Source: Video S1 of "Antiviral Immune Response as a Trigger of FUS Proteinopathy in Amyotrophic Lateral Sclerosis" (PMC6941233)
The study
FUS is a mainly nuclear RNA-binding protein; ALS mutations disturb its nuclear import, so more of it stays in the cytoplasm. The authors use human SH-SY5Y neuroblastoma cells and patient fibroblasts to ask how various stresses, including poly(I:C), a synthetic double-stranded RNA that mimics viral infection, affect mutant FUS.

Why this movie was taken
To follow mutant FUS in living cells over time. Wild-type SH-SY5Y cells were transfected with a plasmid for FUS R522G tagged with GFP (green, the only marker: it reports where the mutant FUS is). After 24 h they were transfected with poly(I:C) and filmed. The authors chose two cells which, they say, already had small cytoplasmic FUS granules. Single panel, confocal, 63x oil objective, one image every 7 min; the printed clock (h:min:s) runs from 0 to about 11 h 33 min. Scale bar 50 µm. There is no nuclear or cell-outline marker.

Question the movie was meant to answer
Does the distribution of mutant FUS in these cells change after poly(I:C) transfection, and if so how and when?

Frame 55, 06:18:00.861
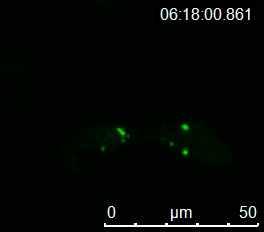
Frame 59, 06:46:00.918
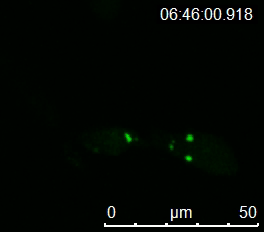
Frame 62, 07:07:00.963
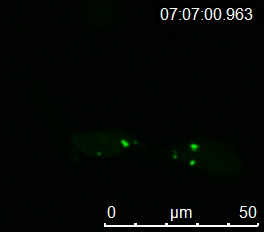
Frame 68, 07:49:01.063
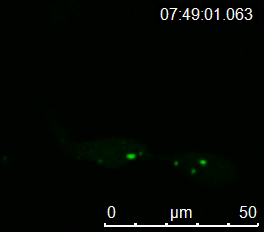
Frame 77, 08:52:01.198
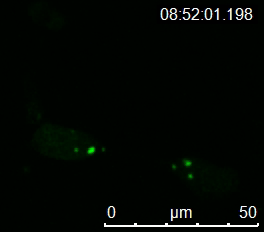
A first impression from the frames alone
Both cells hold most of their granules at the poles that face each other, even after separating. Seen: early granules ring the first cell, but from about 5.6 h nearly all its granules lie at the end facing its neighbour, and the broad opposite part of the body is smooth. The second cell keeps its large body and a satellite at the end facing the first cell. The arrangement persists after the strand disappears and while the second cell moves away, with only small granules elsewhere. The notes record positions but do not explain the mirror-like polarity. Inference: possible causes are a nucleus filling the far part, microtubule transport toward a centrosome as in aggresomes, rearward sweeping by cortical flow, or inherited polarity if the two are sister cells.

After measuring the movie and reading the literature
Protein clumps end up at facing cell ends
In one pair of touching nerve-like cells, clumps of mutant FUS protein that first lay elsewhere ended up at the two ends facing each other and stayed there for about an hour and three quarters after the cells parted, mainly because the cell bodies drew apart while the clumps kept their distance from one another.

What cannot be settled comes first. This is one pair of cells in one movie, with no label for nucleus, centrosome or microtubules, no isolated granular cell and no control film. The arrangement can be measured; its cause cannot.

The arrangement is real in both cells. At about 2-4.5 h it is absent: in 0 of 21 frames do both cells carry the bulk of their granules in the facing half, and the right cell's brightest aggregates lie on the far side. It appears between about 4.7 and 6.2 h, and in frames 57-85 both cells are polarised toward each other in 29 of 29 frames. In the right cell 121 of 121 detections face the neighbour in frames 49-85. In the left cell this holds for the main aggregate but not for all granules: all of them face right in only a minority of frames. The strand reaches background by frame 79 and the arrangement lasts to about frame 94; the right cell is poorly seen at the end.

How it arises is partly visible. While the two bodies move from 20 to 30 um apart, their main aggregates stay 20-24 um apart. This comparison is immune to stage drift and holds at three outline settings. The bodies therefore extend or shift outward past their aggregates; later, aggregates and bodies move apart together. A nucleus filling the far part would explain the smooth region, and in the right cell a nucleus-sized empty space does lie there. But no nuclear outline shows, and the left cell's empty space is not consistently off-centre.

Other causes fare unequally. Rearward sweeping alone does not fit the left cell, whose aggregate stays at the facing end when the cells approach again. A lasting sister-cell bridge is not seen: the first strand is gone at frame 8 and contact is made again. Centrosomal gathering stays open, because the left cell's granules move against its body and the same group has described juxtanuclear FUS aggregates by the centrosome under transcription arrest. Chance stays open too: two cells on a shared axis face inward one time in four, and with a nucleus-sized space excluded the per-frame p values are 0.05-0.22.

The paper reports clustering into one or two aggregates and prints this movie as Figure 3E, where the positions can be seen without comment. Gathering at one side is well known; only the facing pair, kept after parting, was not found in print. It is a modest new case.

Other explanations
1. Microtubule- or centrosome-based gathering, aggresome-like: about 25%, may act together with the best explanation. Test needed: centrosome label or microtubule disruption; cannot be run. For: L's aggregates merge to one main body and move against its cell body; aggregates of the two cells approach slightly; published FUS aggregates lie near the centrosome. Against: R keeps about three separated aggregates; satellites sit in the tip.
2. Rearward sweeping in migration, as sole cause: about 5%. Test run: after frame 83 the cells approach again (body distance 51.4 to 41.9, aggregates 41.2 to 34.6 um, drift-free) and L's main aggregate remains 5.0 to 3.1 um from its facing end, now the leading end in the lab frame. Against sweeping for L; R gives no such reversal.
3. Inherited sister-cell polarity: about 5%. Test needed: film division; cannot be run. For: joined end to end at frame 1. Against: the strand of frame 7 is gone at frame 8 and the cells meet again later; R's aggregates first lay at the opposite pole. Identity of L through its dim frames 9-15 is inferred.
4. Coincidence: two cells polarised along a shared axis both point inward 1 time in 4; n = 1 pair, not excluded.
5. Artefact (single optical section, late cropping): under 5% for frames 49-82.

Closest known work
PMC4159159 (opened in passages), nearest: same group and FUS R522G. Granules cluster into aggregates under arsenite; with transcription arrest RNA-free FUS aggregates become juxtanuclear near the centrosome. Same: FUS granules gathering to few bodies. Differs: other stimulus, no mention in the passages read of neighbouring cells or of bodies parting while aggregates stay. Left as new: the facing arrangement in one pair and its persistence after parting.
PMC1750924 (opened in passages): huntingtin aggresomes at the MTOC, inherited by one daughter. Differs: other protein; not mirrored in both cells.
PMC13288479 (opened in passages): Zika and West Nile replication sites gather at one side of the nucleus at the MTOC. Differs: real infection, no FUS.
PMC2893098 (opening only): centrioles and the intercellular bridge; a lead only.
PMC9033585, PMC1090566 (openings only): aggregates at the centrosome.
No paper on facing aggregates in cell pairs was found in 8 searches of the open subset.

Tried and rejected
Nuclear shadow in cell-aligned averages: none seen, so the nucleus explanation has no direct test. Random-placement nulls: only suggestive, and weak once a nucleus-sized disc is excluded. Detection threshold 8-40: no change. Outline threshold 6, 8, 10: the drift-free result holds, late R room does not. 'All granules' for L: rejected. Continuous intercellular bridge: not seen, gap at frame 8. Sole rear sweeping: against for L. Isolated-cell control: none; the third bright cell leaves without aggregates.

